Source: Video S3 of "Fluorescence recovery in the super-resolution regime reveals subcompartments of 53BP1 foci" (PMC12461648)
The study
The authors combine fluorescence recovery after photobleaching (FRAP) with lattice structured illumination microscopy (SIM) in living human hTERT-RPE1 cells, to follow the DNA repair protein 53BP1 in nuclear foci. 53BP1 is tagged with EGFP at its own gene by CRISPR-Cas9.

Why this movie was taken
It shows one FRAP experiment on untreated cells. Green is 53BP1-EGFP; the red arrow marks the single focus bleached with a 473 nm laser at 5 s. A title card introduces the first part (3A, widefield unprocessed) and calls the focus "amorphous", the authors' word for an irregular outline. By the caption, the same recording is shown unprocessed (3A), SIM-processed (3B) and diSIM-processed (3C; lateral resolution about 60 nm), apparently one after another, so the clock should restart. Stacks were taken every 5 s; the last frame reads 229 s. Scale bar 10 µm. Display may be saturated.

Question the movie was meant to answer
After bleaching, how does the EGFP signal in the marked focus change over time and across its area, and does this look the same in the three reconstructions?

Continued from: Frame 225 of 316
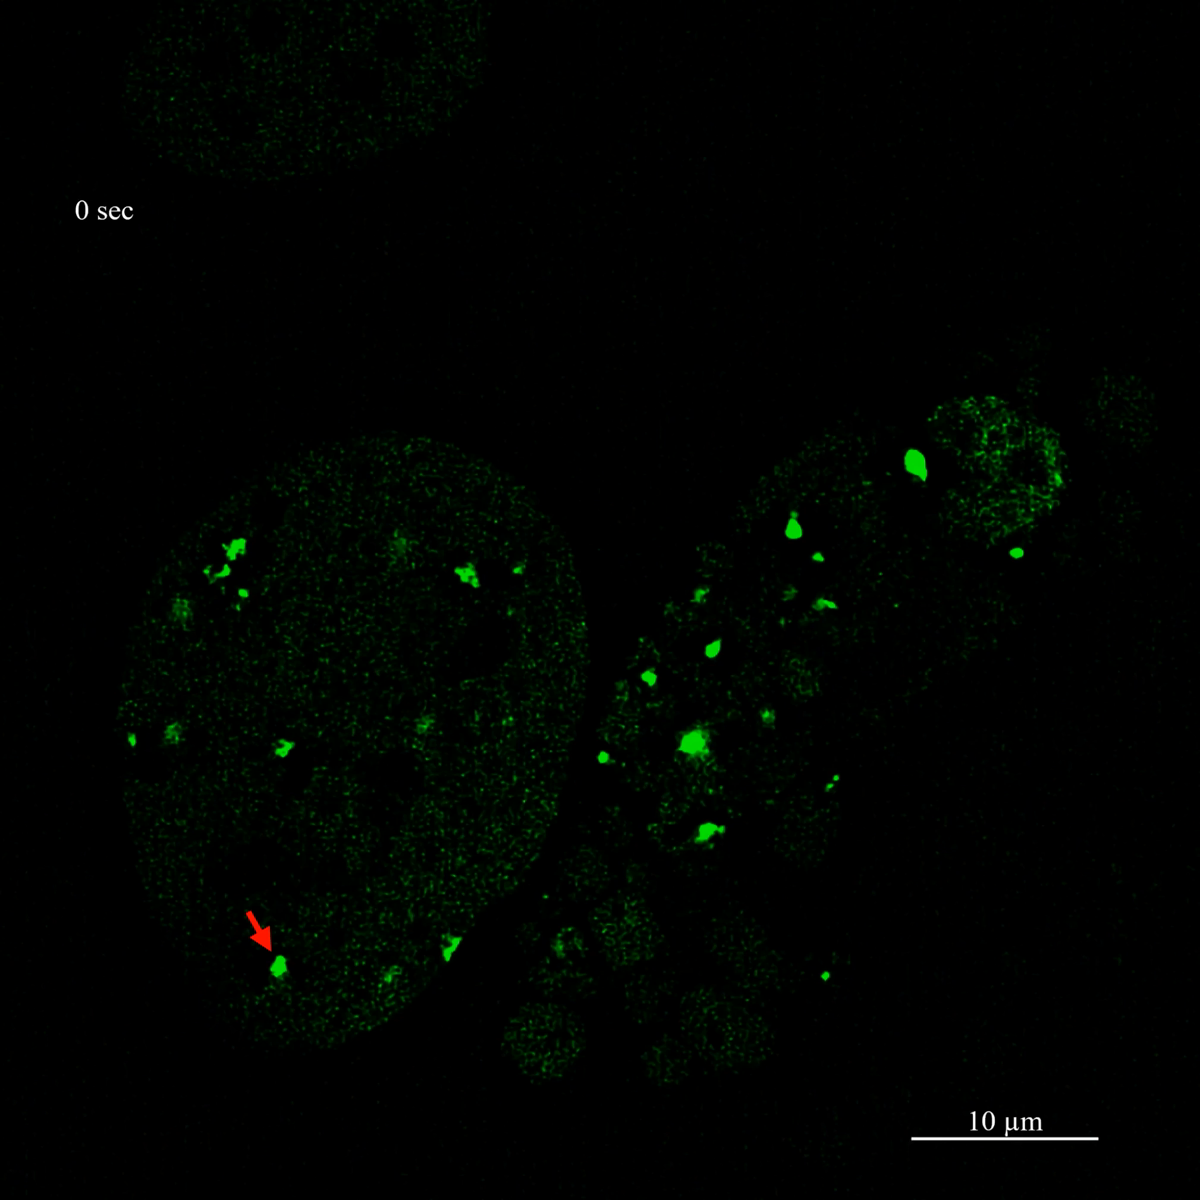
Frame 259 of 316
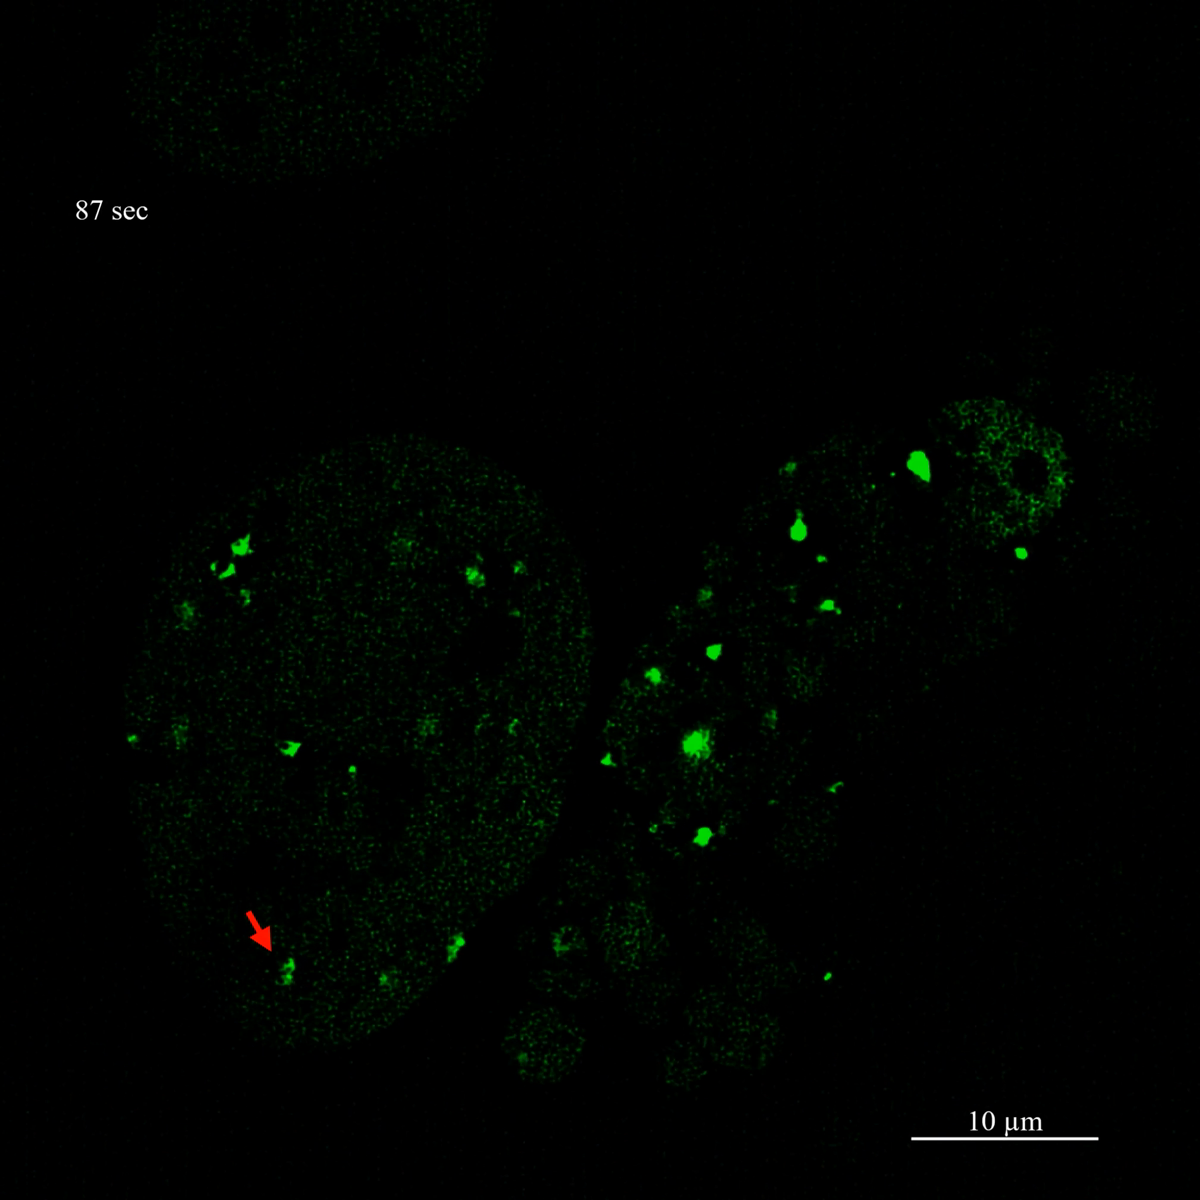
53BP1 returns first as a sparse scatter over roughly the footprint of the old focus, then builds up in particular patches. At 5 s nothing stands out at the site; by 10–26 s faint strands cover much of it. At 31–41 s the signal forms a ring around a dim interior, at 51–56 s it partly fills in, and by 71–87 s it becomes an elongated row of lobes about 1.4 µm long. The early spread suggests that binding sites across much of the focus were still available, rather than the focus regrowing from one point.

The lobes need not be places of faster exchange. Even, partial refilling could reveal packing that display saturation hid before bleaching; separating the two needs each patch normalised to its starting signal. In the companion recording of a compact focus, the first returning signal is also granular, but it then fills into a solid body. Early graininess is thus not special to this focus, whereas the lasting gaps may be. Unbleached foci urge caution: the small round member of the clustered group loses its sharp core and turns granular, and the focus nearest it across the nucleus breaks into pieces. Gaps also arise without targeted bleaching, probably through chromatin motion, focal shift or fading.

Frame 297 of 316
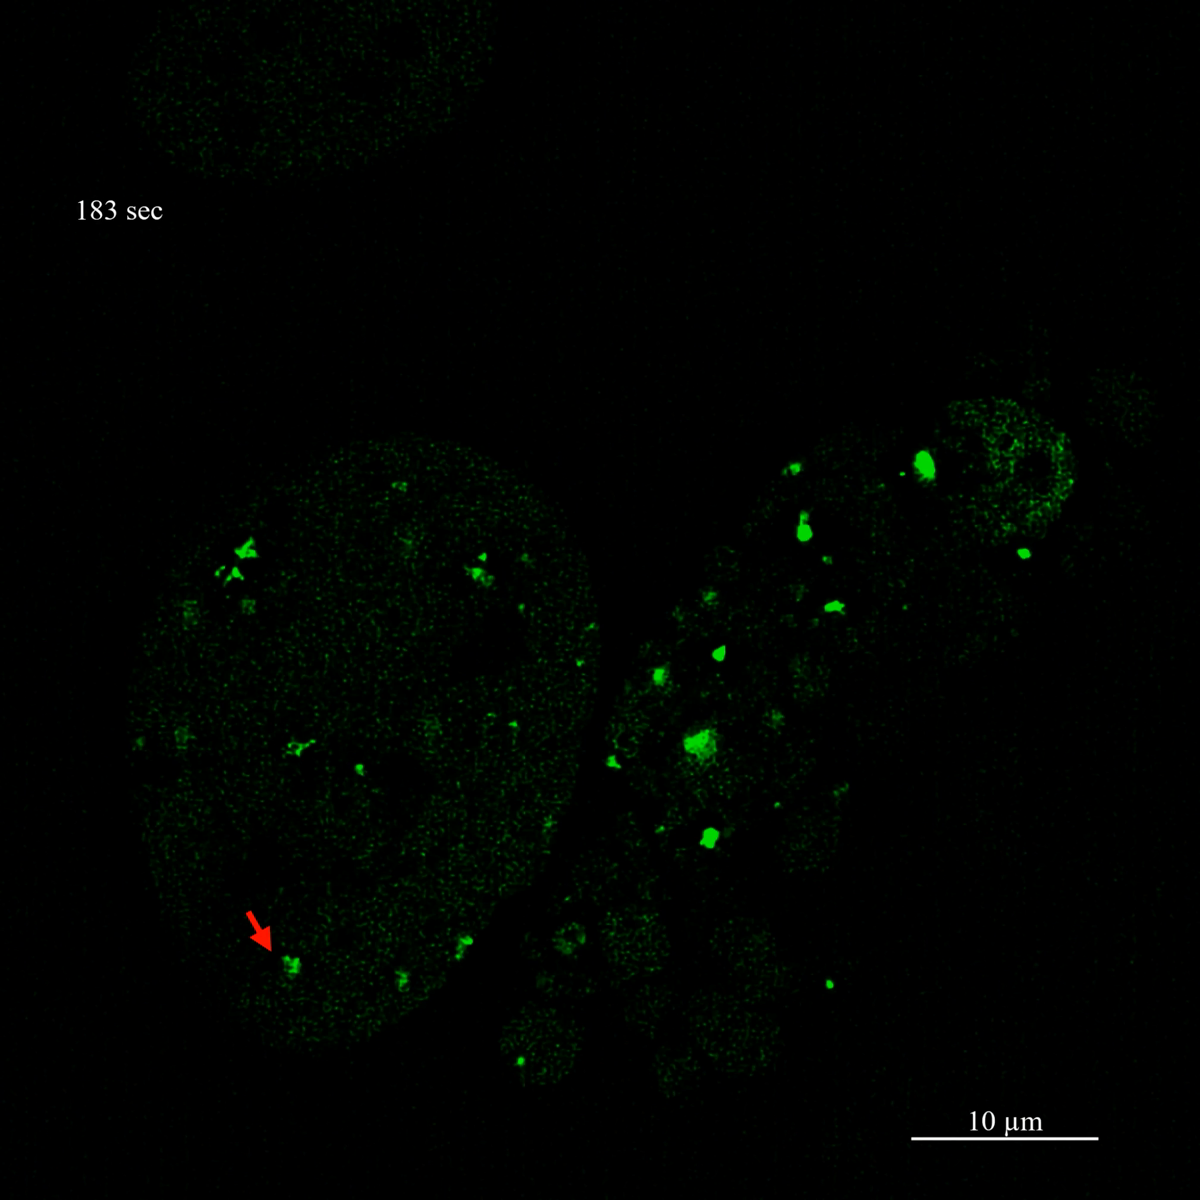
53BP1 at the marked site is in its slow phase again: it gains a little signal while its arrangement keeps changing. From 87 to 183 s the focus goes from a row of lobes to lobes around a gap by 117 s, a compact elongated clump at 132 s, an open gap again at 148 s, and a notched cluster at 183 s. Its signal rises from about 55% to around 65% of the start on this display while unbleached foci fade, so 53BP1 is probably still arriving. No gap fills for good and no lobe stays distinct, so even at finer resolution the pattern does not map fixed fast- and slow-exchanging zones.

The unbleached focus near the middle of the nucleus opens over the same period from a notched lump into a thin, broken strand, so lobes and gaps are not specific to recovery. Chromatin carrying bound 53BP1 may be turning or spreading. However, a punctum at one nuclear edge dims while others emerge at the opposite edge, favouring some tilt or focal shift. The dim focus beside the marked one brightens and dims from stack to stack without a trend, as expected if different parts pass through the plane or noise dominates.

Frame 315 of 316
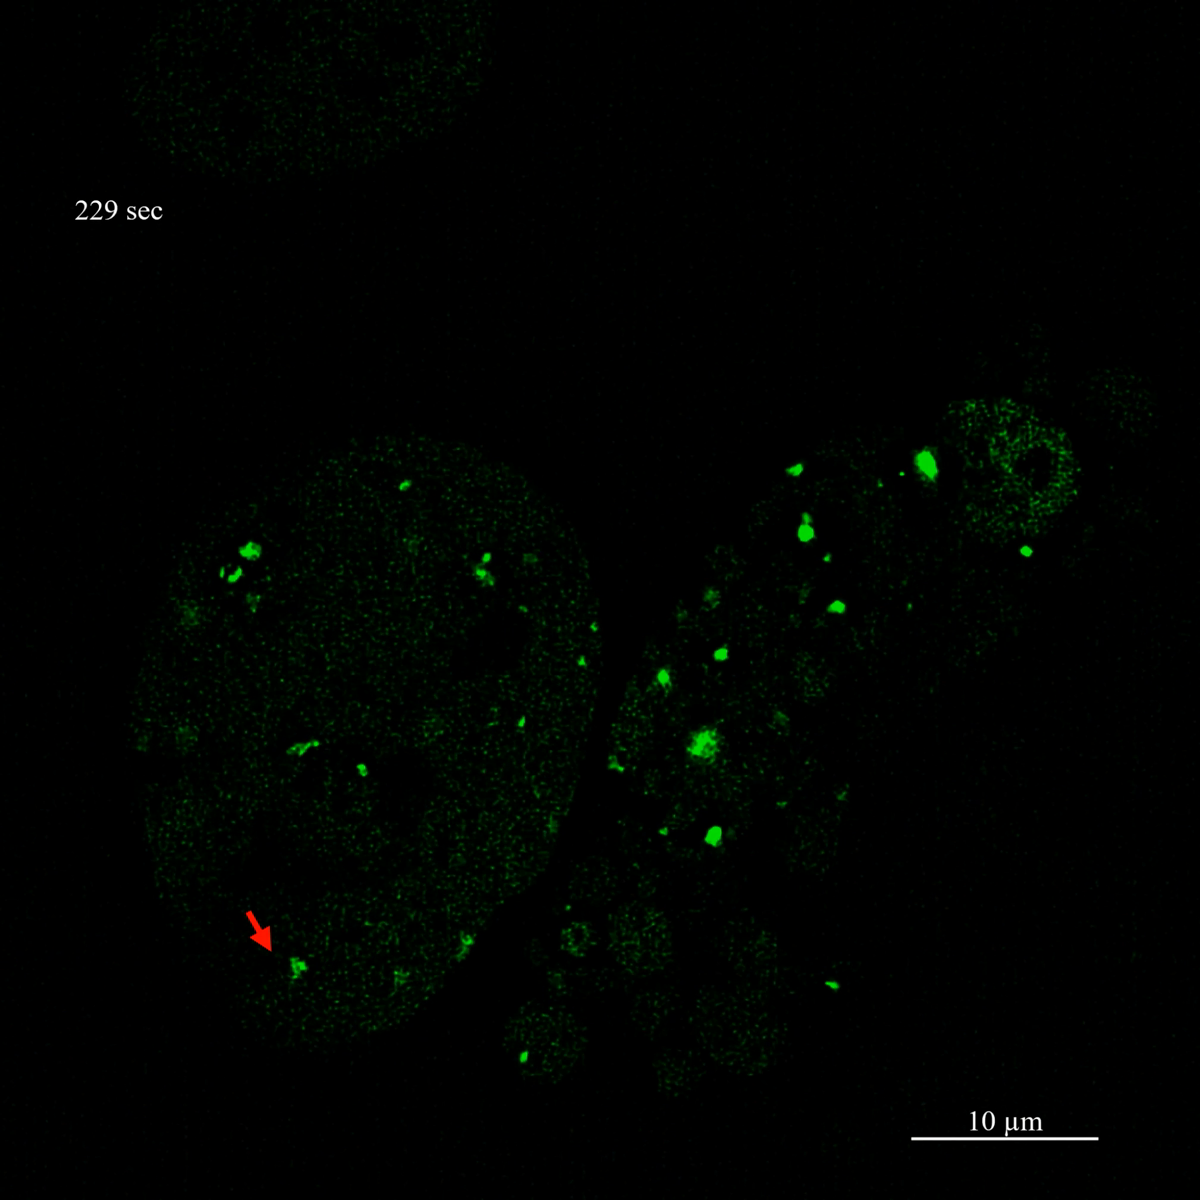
53BP1 at the marked site ends the diSIM recording partly restored and still unevenly arranged. From 183 to 229 s the focus passes from a notched cluster to a hook, a compact triangular clump and then small lobes, without regaining its dense body from before bleaching. It shifts about 0.2 µm, much as its neighbours do, so it stays anchored while its outline changes.

Unbleached foci behave similarly: the largest piece of the clustered group goes from branched to rounded, while the mid-nuclear focus stays a thin strand. The dim focus beside the marked one keeps flickering with no lasting change.

Across all three reconstructions, most of the visible return comes within the first minute or so, reaching roughly half the starting signal, and little is added later. Because unbleached foci lose about a third of their signal by the end, that late plateau probably hides continued slow exchange. SIM and diSIM add patchy refilling that widefield cannot resolve. Whether patches reflect local binding kinetics, site density or chromatin motion remains open; corrected, patch-by-patch recovery curves could help decide.

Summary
53BP1 concentrates on damaged chromatin while exchanging with a dilute nucleoplasmic pool, so bleaching one focus exposes turnover that is otherwise hidden. At 0 s the target nucleus held about a dozen foci, and the marked one was a dense body about 1 by 1.3 µm. At 5 s the focus had no signal above its surroundings, and the nucleoplasm within 1–2 µm had also lost more than half. Faint strands returned across the old footprint by 10–15 s. In widefield the signal reached about a quarter of its start at 20 s and 40% at 51 s, and by 71–87 s SIM and diSIM showed an elongated row of lobes. Unbleached 53BP1 was therefore replacing bleached molecules at the same site, at a pace probably set both by restocking of the local pool and by release of bound protein. From about 87 to 229 s the focus rose only to about half its starting signal while lobes and gaps rearranged. Unbleached foci lost about a third of their signal by the end, so relative to them the marked focus kept climbing, to roughly 70–80%: slow exchange probably continued. The focus kept its place among its neighbours as the nucleus moved about 0.8 µm, as expected if chromatin anchors it. Unbleached foci also changed outline, so chromatin motion, nuclear tilt, focal shift and imaging-induced fading limit interpretation of the late phase.

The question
The movie answers partly. In all three reconstructions 53BP1 signal is lost, returns mostly within the first minute or so, and then changes little, below its starting level. Widefield (frames 11–101) shows this time course but not the pattern. SIM (frames 119–209) and diSIM (frames 225–315) show patchy return: scattered strands, then lobes around shifting gaps, against a dense starting focus whose interior is hidden by display saturation. In the companion recording of a compact focus, early granular signal fills into a solid body, so the lasting gaps here are a real contrast. Their cause is not shown, because unbleached foci also break into lobes and reshape at a similar pace. The three versions are one recording of one focus, so their agreement is not replication. The fractions given come from displayed brightness and a rough fading correction, so they are estimates rather than a calibrated mobile fraction or rate.

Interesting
1. The unbleached mid-nuclear focus changes from a notched lump at 0 s to a thin strand by 168–183 s, which lasts to 229 s. Damaged chromatin may be extending or turning. I am confident of the shape change, unsure of its cause. Three-dimensional imaging with a chromatin label would separate remodelling from a focal shift.

2. A punctum near that focus starts to rise at about 20–30 s, brightens for about a minute and persists, while others emerge at the nuclear edge facing the adjacent cell and one at the opposite edge fades. The nucleus moves about 0.8 µm toward that edge and the third nucleus hardly moves, so a slight roll of the nucleus is more likely than new recruitment. Full stacks, with a second damage marker, would test this.

3. The adjacent cell carries very bright puncta among many rounded bodies, and the target nucleus, about 26 by 33 µm, covers at least twice the area of the nuclei in the companion recordings, with many foci despite no treatment. Failed or faulty mitosis could link these features, but this is speculative; the bodies may not be nuclear. DNA and lamin staining, DNA content measurement and time-lapse from the preceding division would test it.

